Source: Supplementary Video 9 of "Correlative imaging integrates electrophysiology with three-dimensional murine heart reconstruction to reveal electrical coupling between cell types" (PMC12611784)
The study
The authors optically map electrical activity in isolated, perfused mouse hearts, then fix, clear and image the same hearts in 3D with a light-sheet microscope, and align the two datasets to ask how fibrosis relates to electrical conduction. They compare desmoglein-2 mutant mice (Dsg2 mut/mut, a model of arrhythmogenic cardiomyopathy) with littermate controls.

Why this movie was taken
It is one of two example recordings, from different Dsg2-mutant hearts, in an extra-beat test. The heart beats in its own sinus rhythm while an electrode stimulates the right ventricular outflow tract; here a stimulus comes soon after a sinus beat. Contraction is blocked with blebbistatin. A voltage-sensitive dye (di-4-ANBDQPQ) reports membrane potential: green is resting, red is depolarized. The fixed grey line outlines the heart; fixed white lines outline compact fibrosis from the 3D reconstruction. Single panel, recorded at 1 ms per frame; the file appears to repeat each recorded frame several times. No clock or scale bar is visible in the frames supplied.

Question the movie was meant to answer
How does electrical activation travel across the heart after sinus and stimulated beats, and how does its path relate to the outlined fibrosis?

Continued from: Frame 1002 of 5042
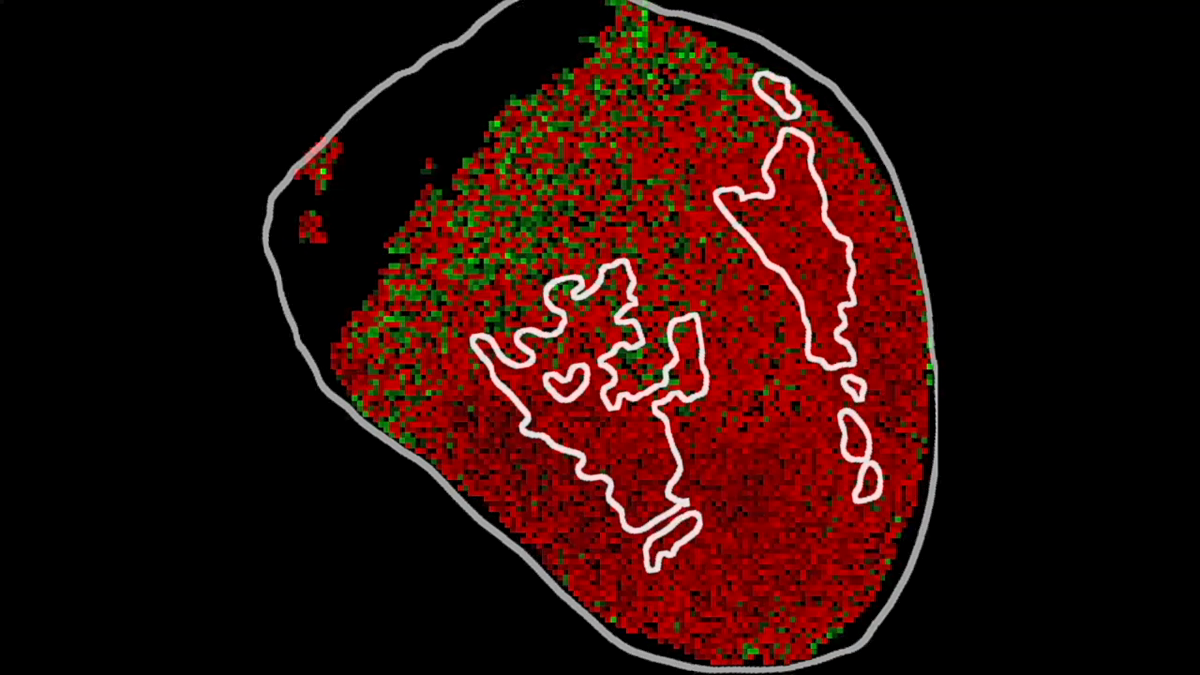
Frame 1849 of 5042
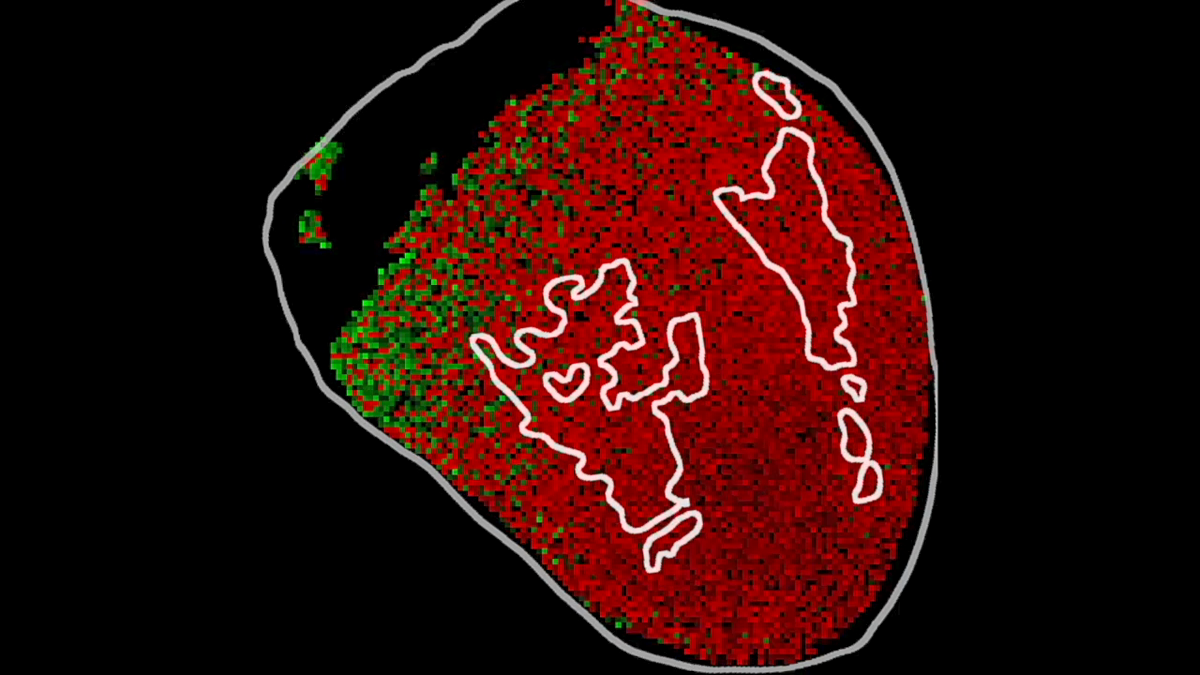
The tachyarrhythmia persists, but the rhythm has changed form: after many turns around mid-ventricle, each wave now sweeps outward from a basal origin. Myocytes at the basal end of the early flank and in the isolated basal islands fire first. The front then moves along base and flank, passes through the central patch, and reaches the apex and lateral margin last. The whole surface then stays depolarized before the flank starts recovering, as it does now, and no visible front links the last-fired apex to the flank's next activation. The time between beats has also lengthened by roughly a quarter compared with the circling phase.

The surface circuit has therefore broken up or moved out of view. A basal focus, repeated stimulation, or a circuit through deep or unmapped muscle that exits at the base would all fit. In this phase the central scar does not look like an anchor, since the wave crosses its outline.

Muscle outside the long lateral fibrosis still rests after the tissue within it has fired, again suggesting delayed entry, though the apex is equally late. Each wave starts before apical-lateral muscle fully recovers, so excitation probably follows Na⁺ channel recovery.

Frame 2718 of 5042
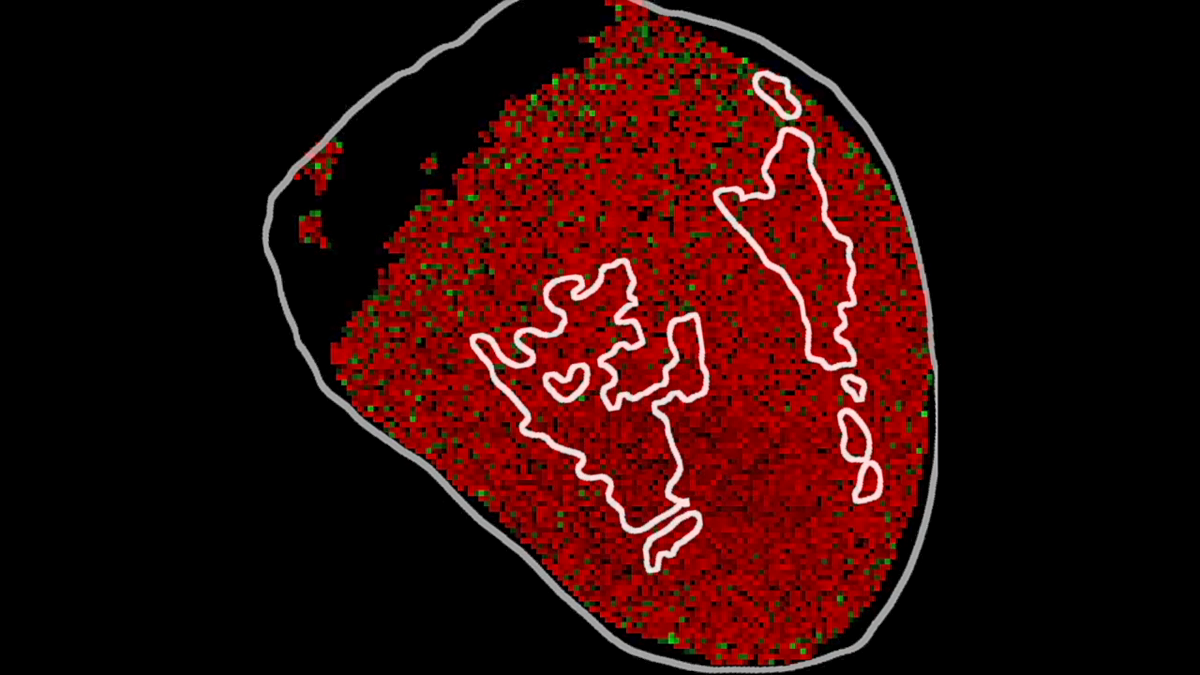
The tachyarrhythmia persists, but its route has changed twice. For several cycles the flank again followed the apex: apical and apical-lateral muscle fired first, then the early flank and isolated basal islands, while the base hardly recovered. This resembles the circling phase and suggests that the outward-sweeping pattern was not permanent, although the whole loop could not be followed through the poorly recovering base.

Now the myocytes along the base and basal-lateral wall fire first, while the flank and isolated basal islands fire late. In the latest cycle, that basal-lateral muscle recovers first, then depolarizes across a broad area almost at once. The flank and apex still hold much resting signal and follow afterwards. The whole surface is then depolarized, with the base just starting to recover again. A single fixed flank-side driver cannot explain this. A drifting circuit, a second focus or a changing exit from deep or Purkinje tissue would fit.

Mid-ventricle, including much of the central scar, barely reaches rest before the next wave, probably reflecting incomplete recovery or mixed deeper signal. Muscle inside the basal part of the lateral fibrosis fires with its surroundings, whereas the margin beside its apical part waits, so the apparent delay there depends on wave direction as well as scar.

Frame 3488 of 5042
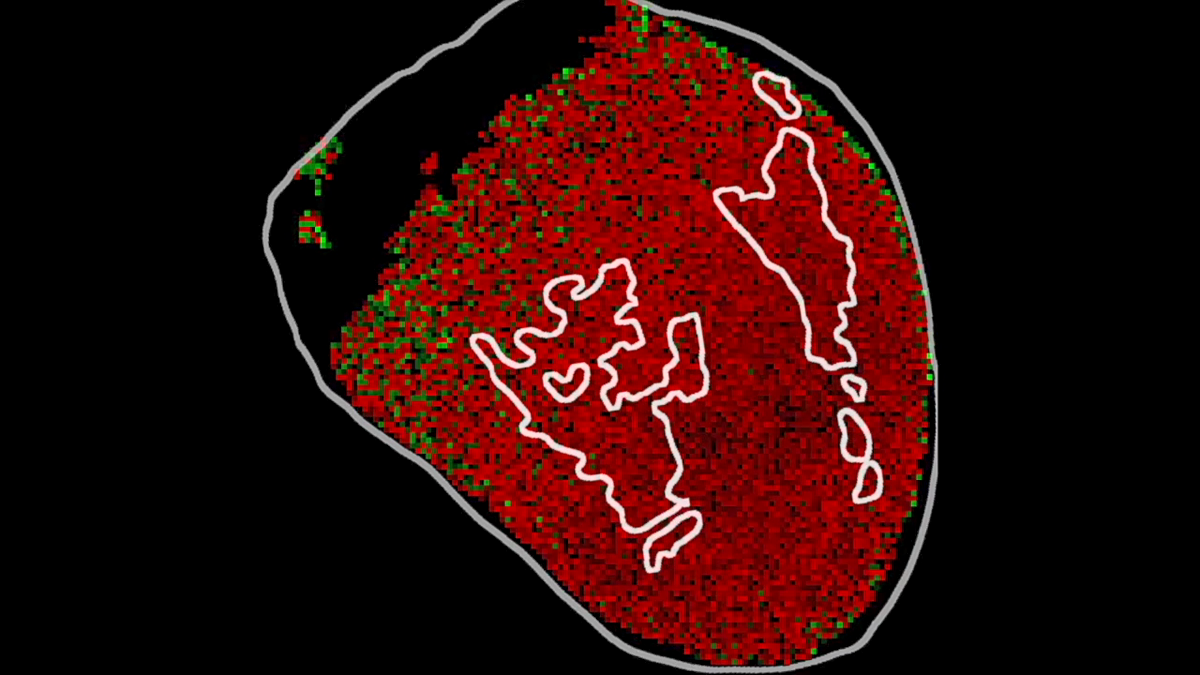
The tachyarrhythmia persists, but the lead has returned to the basal end of the early flank and the isolated basal islands. In the latest cycle these myocytes recover first and fire first, while the apex and lateral wall are still repolarizing. The front sweeps along base and flank, covers the central scar, then takes the apex and finally the lateral margin. The basal-lateral lead was therefore temporary, which argues for wandering exits or competing sources, with a drifting circuit still possible. No surface front links the late margin to the flank's next firing, so any return path would have to be deep or unmapped.

The last myocytes to depolarize lie outside the apical part of the long lateral scar and around its satellites, after the apex has fired. Slow entry past scar fits, as does distance from the source. Muscle between the scars still barely reaches rest between waves, probably from incomplete recovery or mixed deeper signal. Now the flank is repolarizing again while most of the ventricle remains depolarized.

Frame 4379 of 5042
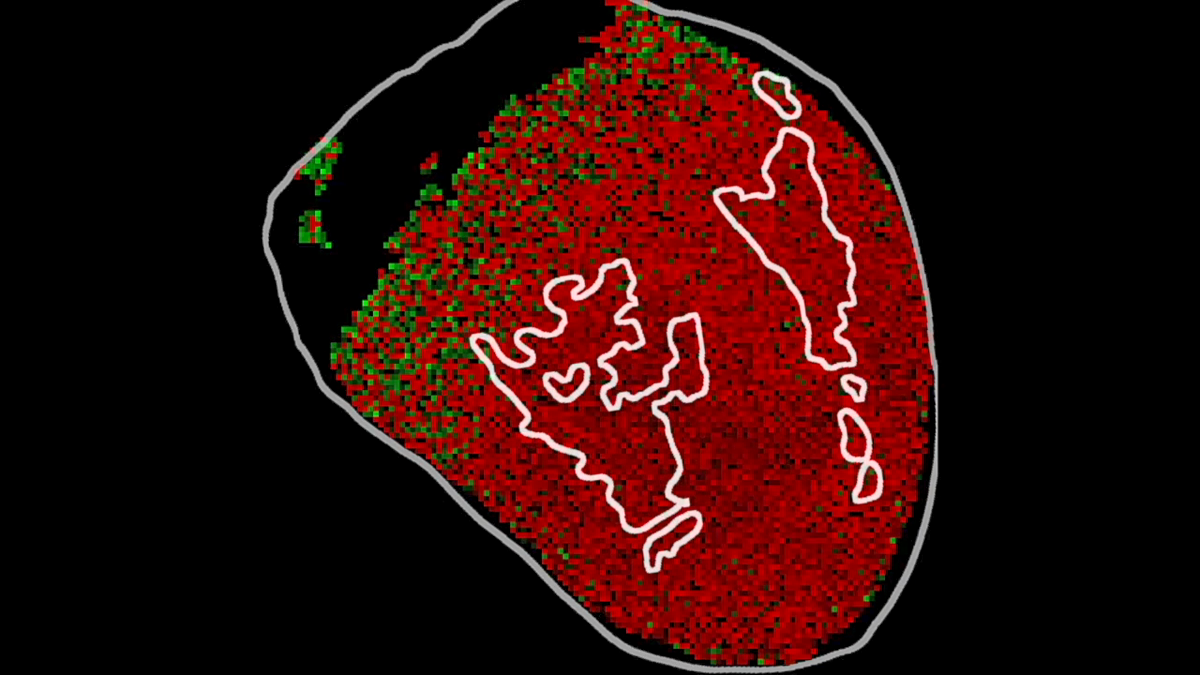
The tachyarrhythmia persists, but its lead keeps alternating. In several beats since the last note the basal-lateral wall or far base fired first and the flank last, as in the earlier basal-lateral phase, so that lead was not a single detour. In the latest cycle, myocytes at the base and inner upper flank depolarize while the outer flank still rests. The whole flank follows, then the apex. Changing exits from deep or Purkinje tissue, competing sources or a drifting circuit fit this better than one stable basal source. No surface front links the late lateral margin to the next basal firing, so any re-entry at this stage is not visible on the surface.

Resting muscle outside the long lateral scar shrinks to a pocket near its apical end and first satellite, after the basal-lateral wall and apex have fired. Excitation probably rounds the scar from both ends, though distance contributes.

The central scar and muscle between the scars lose almost no depolarized signal, probably from brief diastole or blended deeper signal. The flank and base are now repolarizing again, presumably restoring Na⁺ channel availability for the next wave.

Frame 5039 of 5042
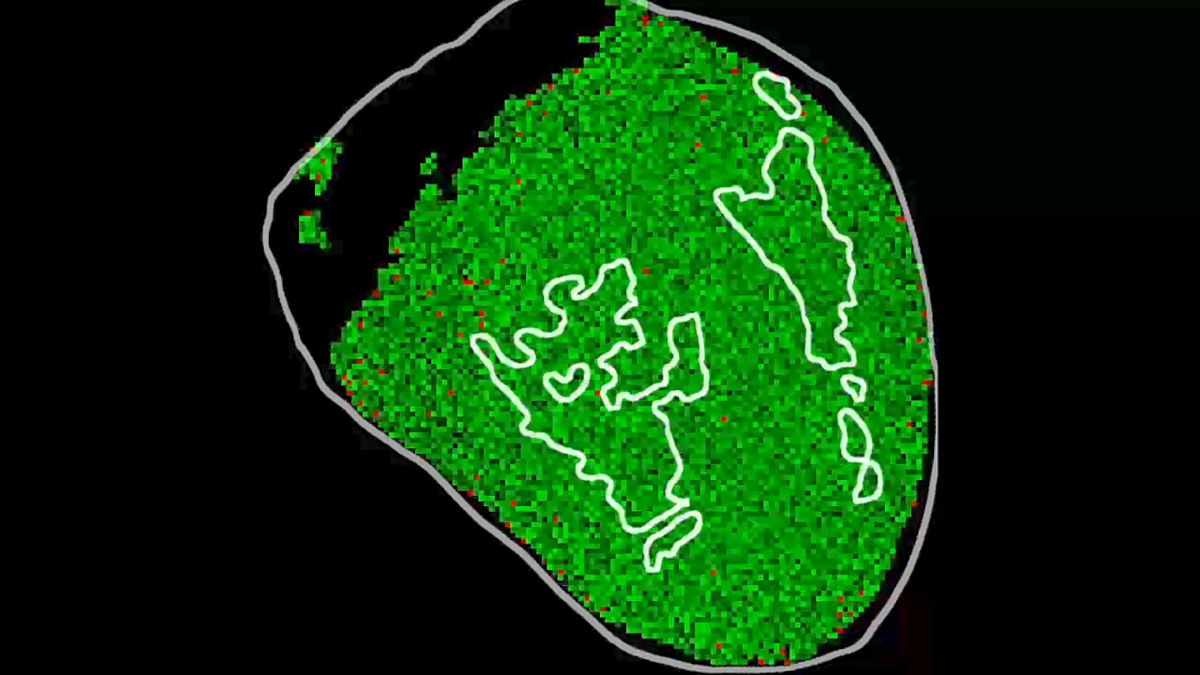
The tachyarrhythmia has stopped, and the ventricles are back in diastole. Before the last beat the muscle waited longer than in the preceding cycles and recovered more completely. The base and basal-lateral wall then fired across a broad area, with a second early patch in apical-lateral muscle, and the whole surface depolarized about as fast as in the sinus beat. Repolarization followed, base and flank first and the muscle between the scars among the last, and no new wave appeared. Resting signal has since held for more than one arrhythmic cycle. The scattered depolarized pixels change place without recruiting neighbours, so they are probably noise.

Nearly synchronous firing would leave no recovered muscle beside active muscle for a wave to re-enter, which may be why re-entry could not continue. A focus that fell silent, or repeated stimulation that stopped, would also fit. The lack of a new sinus breakthrough could reflect overdrive suppression, known to follow rapid activity if the sinus node was captured, or simply the normal wait for the next beat.

The central scar and the muscle between the scars now reach rest like their surroundings. Their poor recovery earlier was therefore not fixed depolarization; brief diastole explains it better, though deep muscle may have contributed. Scar alone evidently does not sustain the rhythm.

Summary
In these ventricles, Na⁺ current fires each myocyte, gap junctions pass excitation on, and K⁺ currents restore rest. The dye reports quiet diastole through frame 56. A broad flank breakthrough at frame 67 is probably the Purkinje-fed sinus beat, and it captures the surface quickly. From about frame 133 a basal wave, probably the early stimulus, fails to enter mid-ventricle from the base but creeps down the flank, crosses the central fibrosis and captures the rest by frame 199. Mid-ventricle then re-excites the recovered base and flank by frame 243, closing a visible re-entrant loop. After about two turns the rotation reverses (near 345–370) and continues until about frame 1300. Later waves sweep outward from the base and flank (1849), run from apex to flank (about 2050–2450), or start at the basal-lateral wall (2718 and again around 3680–4090), with basal-flank leads in between (3488, 4379). After a longer pause, one nearly synchronous beat near frame 4700 ends the rhythm, and the ventricles stay at rest through frame 5039. What sustained the later phases is unclear. File repeats prevent conversion to milliseconds.

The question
The movie answers this partly. The sinus beat activates a broad flank almost at once (67). The probable stimulated beat meets one-way block at the basal border, where no compact fibrosis is outlined, and conducts slowly along the flank before rapid capture (133–199). It returns through mid-ventricle and base to the flank, so a circuit is visible; its path passes round and through the flank-side part of the central fibrosis (199–287). The front pauses at that scar edge, but refractoriness could also cause the pause, and the scar outline is crossed. Muscle outside the long lateral fibrosis repeatedly fires late, after tissue near its ends (before 100, 199, 287, 4379), suggesting detour or delayed entry; distance and wave direction also matter (2718). The stimulus is unmarked, and deep pathways are unseen.

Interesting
First, the early re-entry uses one pair of limbs in both directions. Initially the base blocks and the flank conducts; from about frame 345 the flank front dies and the base conducts, reversing the rotation. Uneven recovery of Na⁺ channels, rather than fixed scar, could decide which limb blocks; I am moderately confident. Varying the stimulus timing while mapping local refractory periods would test it.

Second, the stimulated and first re-entrant beats creep, then capture remote muscle quickly, and apical-lateral muscle fires ahead of the main front. Late Purkinje or deep-muscle entry could explain this; confidence is moderate. Endocardial mapping, or repeating the test after chemical Purkinje ablation, would test it. The same pathways could provide the shifting exits of the later rhythm, including the phase from about frames 2016 to 2350 when basal muscle between the scars almost loses its resting bands.

Third, the rhythm ends after a longer pause and one nearly synchronous beat, and both scar outlines return to rest with their surroundings. Uniform firing may have left no excitable gap for re-entry; confidence is low, since a silent focus or the end of pacing would look similar. Tissue within the central outline had carried signal, so surviving myocytes may bridge it, although scattered or deep light could contribute. Stimulus timestamps, panoramic mapping, and myocyte and connexin-43 staining aligned with local microelectrode recordings would help separate these.

